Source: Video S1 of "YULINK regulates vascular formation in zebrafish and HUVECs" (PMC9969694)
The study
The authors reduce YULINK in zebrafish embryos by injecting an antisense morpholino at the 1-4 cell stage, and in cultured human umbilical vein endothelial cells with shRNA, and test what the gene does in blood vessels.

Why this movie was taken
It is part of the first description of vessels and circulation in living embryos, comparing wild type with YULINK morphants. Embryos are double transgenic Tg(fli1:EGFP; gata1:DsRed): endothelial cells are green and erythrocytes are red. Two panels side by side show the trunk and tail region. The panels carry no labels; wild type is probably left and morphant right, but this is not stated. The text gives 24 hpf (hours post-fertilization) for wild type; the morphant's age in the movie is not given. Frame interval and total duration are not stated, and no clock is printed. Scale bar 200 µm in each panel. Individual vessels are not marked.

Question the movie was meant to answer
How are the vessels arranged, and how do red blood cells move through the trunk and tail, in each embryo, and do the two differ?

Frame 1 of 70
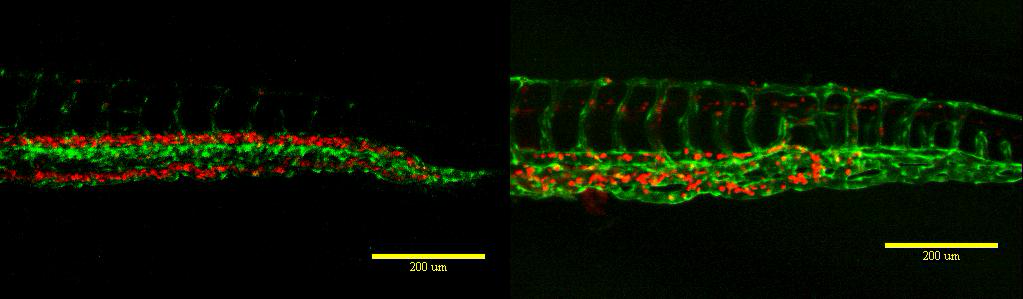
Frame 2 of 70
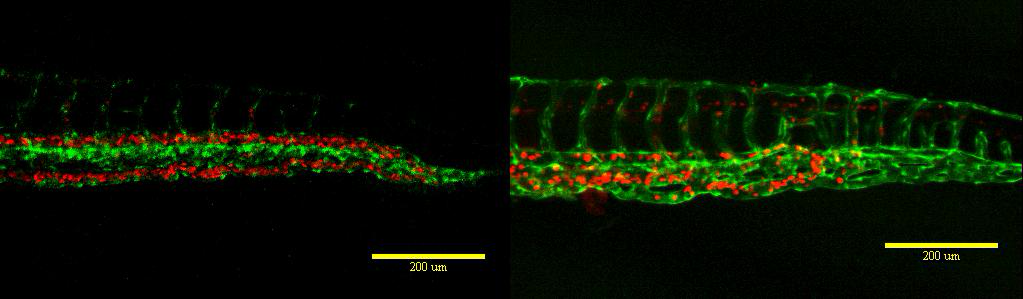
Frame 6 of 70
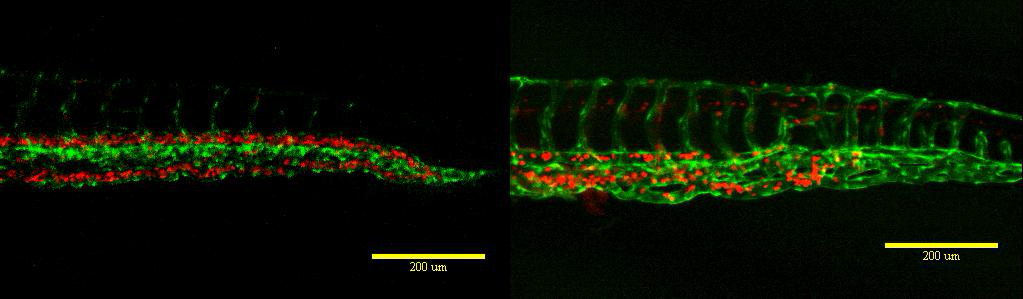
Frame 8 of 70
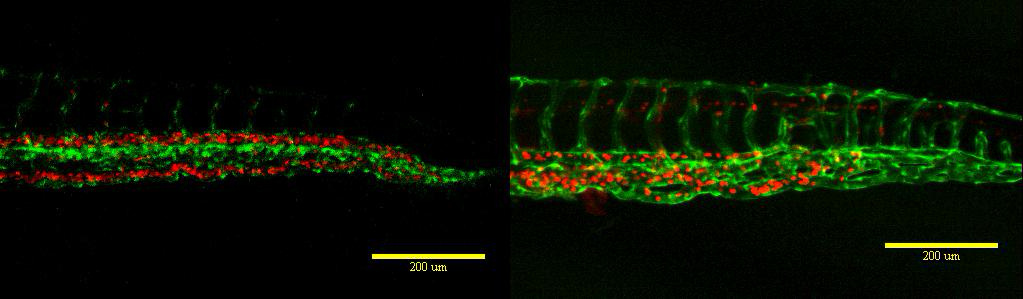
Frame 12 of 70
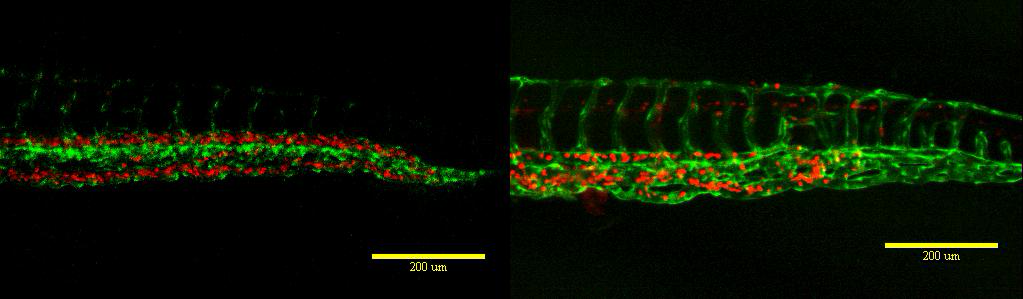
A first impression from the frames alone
A mid-height cross-link has joined the arterial circulation, and the left embryo has a similar strand without visible blood. Seen: erythrocytes repeatedly enter and traverse the right embryo's cross-link and reach the dorsal vessel (46-54, 65-70). The left embryo's strand at similar height carries none that can be resolved. Known: venous-derived lymphatic precursors reach the horizontal myoseptum [PMC6737902], so endothelium there need not be abnormal. Inference: a myoseptal sprout that should stay bloodless may have fused with an artery, or an intersegmental sprout may have turned sideways along the myoseptum.

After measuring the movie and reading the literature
A zebrafish tail artery takes a sideways detour
In the one YULINK-depleted embryo filmed, a small artery in the tail rises halfway, runs sideways for about one body segment and then continues upward, and red blood cells pass through this detour to the vessel along the back.

First, the limits. This is one link in one embryo, with no second movie, no depth, no record of growth and no identity marker. How the link arose, and whether YULINK loss caused it, are untested.

In a fish tail, blood normally climbs to the back through small vessels, one per segment. In the right-hand embryo, which Fig. 1A labels MO, one route is cranked. Red cells leave the aorta, climb to mid-height, move sideways for about 55 µm, roughly one segment, then climb again at the next vessel's position to the dorsal vessel. From there blood runs tailward and drains to the vein.

The first reader saw this correctly. In four sparse stretches I followed cells by hand, and in 4 of 4 a cell crossed the link in this order. Movement in the lower leg and further along is correlated (0.69, 29 frames). In one stall, frames 37-45, a cell rests at the root while the next barely creeps, although the aorta keeps moving.

My automatic tracking is weaker evidence. It found 11 complete tracks, but its forward bias yields 4 from the reversed movie and 5.6 from shuffled frames. An unbiased linker finds 56 forward and 12 backward steps. I therefore claim net forward passage, not strictly one-way flow.

Two details need correcting. By blood, the structure is a crank rather than an H: no cell appeared above the lower leg or below the upper leg in 70 frames. Faint green there means a bloodless half vessel could remain. The left embryo's strand stops short of the next vessel, and that panel is too dim to exclude rare cells.

The reader's inference is half supported: the link does carry arterial blood. I favour misrouted or fused arterial sprouts (0.55) over a captured venous-derived sprout (0.2). That such strands should stay bloodless is too strong, since transient perfused shunts to secondary sprouts are common in normal embryos. Low flow is a possible background, as these morphants have reduced cardiac output, but slowed flow alone produced no such links elsewhere.

The source paper shows the crank without remark; its text treats only early turning of blood and lost veins. Fig. S1, showing morphant vessels, could not be opened. The nearest result is flt1/svep1 double knockdown, with artery-to-artery links at this height in 26 of 280 somites, 8 of 26 lumenised. What remains new is a single perfused example in a YULINK morphant. Counting links in siblings, mismatch-injected and rescued embryos would decide whether it matters.

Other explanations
1. A venous-derived (lymphatic precursor) myoseptal sprout fused to an artery.
 For: such sprouts reach this height, and at least 77.5% of future aISVs are transiently joined to secondary sprouts by perfused shunts.
 Against: those shunts do not join one segment to the next; the paper reports venous loss, although this embryo has a vessel draining to the vein at x≈856.
 About 0.2.

2. A link between two otherwise complete vessels, flow taking the diagonal.
 For: faint green below x≈823.
 Against: 0 of 70 frames with cells in either remaining half.
 About 0.18; a matter of layout that could share either origin.

3. Left- and right-side vessels overlapping in projection.
 For: no depth information.
 Against: hand-followed cells turn both corners, movement is coupled.
 About 0.07.

4. Cause other than specific YULINK loss.
 Chance variant: no siblings counted. Low flow: Yulink morphants have reduced cardiac output, 11.7 against 42.7 µl/min in mismatch controls; against, slowing flow with tricaine gave no aISV-to-aISV links in controls or flt1 morphants. Off-target: the earlier paper used a mismatch control, two further morpholinos and mouse mRNA, but for cardiac and gross phenotypes, not for this link.

5. Bleed-through or fixed pigment: moving cells remain after subtracting the fixed signal. Rejected.

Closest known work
- PMC8977097 (opened; nearest). flt1/svep1 double morphants: abnormal aISV-to-aISV connections at the horizontal myoseptum in 26 of 280 somites (9.3%), 8 of 26 lumenised, never in controls. Same position, partners and lumen. Left as new: a YULINK morphant, and red cells seen crossing (not found in the passages I read), in one embryo.
- PMC5363618 (opened). maeg overexpression: H-shaped links to the adjacent ISV, perfused with blood. Differs: mostly dorsal half, gain of function.
- PMC6499541 (opened). plxnd1 nulls: misplaced segmental vessels that interconnect ectopically. Differs: widespread.
- PMC6737902 (opened). Transient perfused shunts between secondary sprouts and future arteries. Differs: not segment to segment.
- PMC5929932 (opened). hars mutants: ectopic dorsal branching.
- PMC7798328 (opened by keyword). Same morpholino, reduced cardiac output; a search for intersegmental, ISV and vessel found nothing, though that same search also missed "rescue", so it is weak evidence of absence.

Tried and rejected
- Drift, repeated frames: none.
- Bleed-through: fixed patch present, moving cells remain.
- First claim of 11 one-way transits with no backward step: withdrawn as proof. Reversed movie 4, shuffled 5.6 ± 1.7, unbiased linker 12 of 106 steps backward. Replaced by hand-followed passages.
- The 0.4% shuffle result shows temporal order, but shuffling also breaks ordinary continuity, so it does not test direction.
- Quiet link and dorsal vessel during the stall: not unusual.
- Ventral window at x=823 in a check overlapped the link edge (12 frames); the narrower window of a check is used.
- Left strand as a complete bloodless link: rejected; it stops short.
- Speed in µm/s: frame interval unknown.
- Opening the images of Fig. S1: failed.

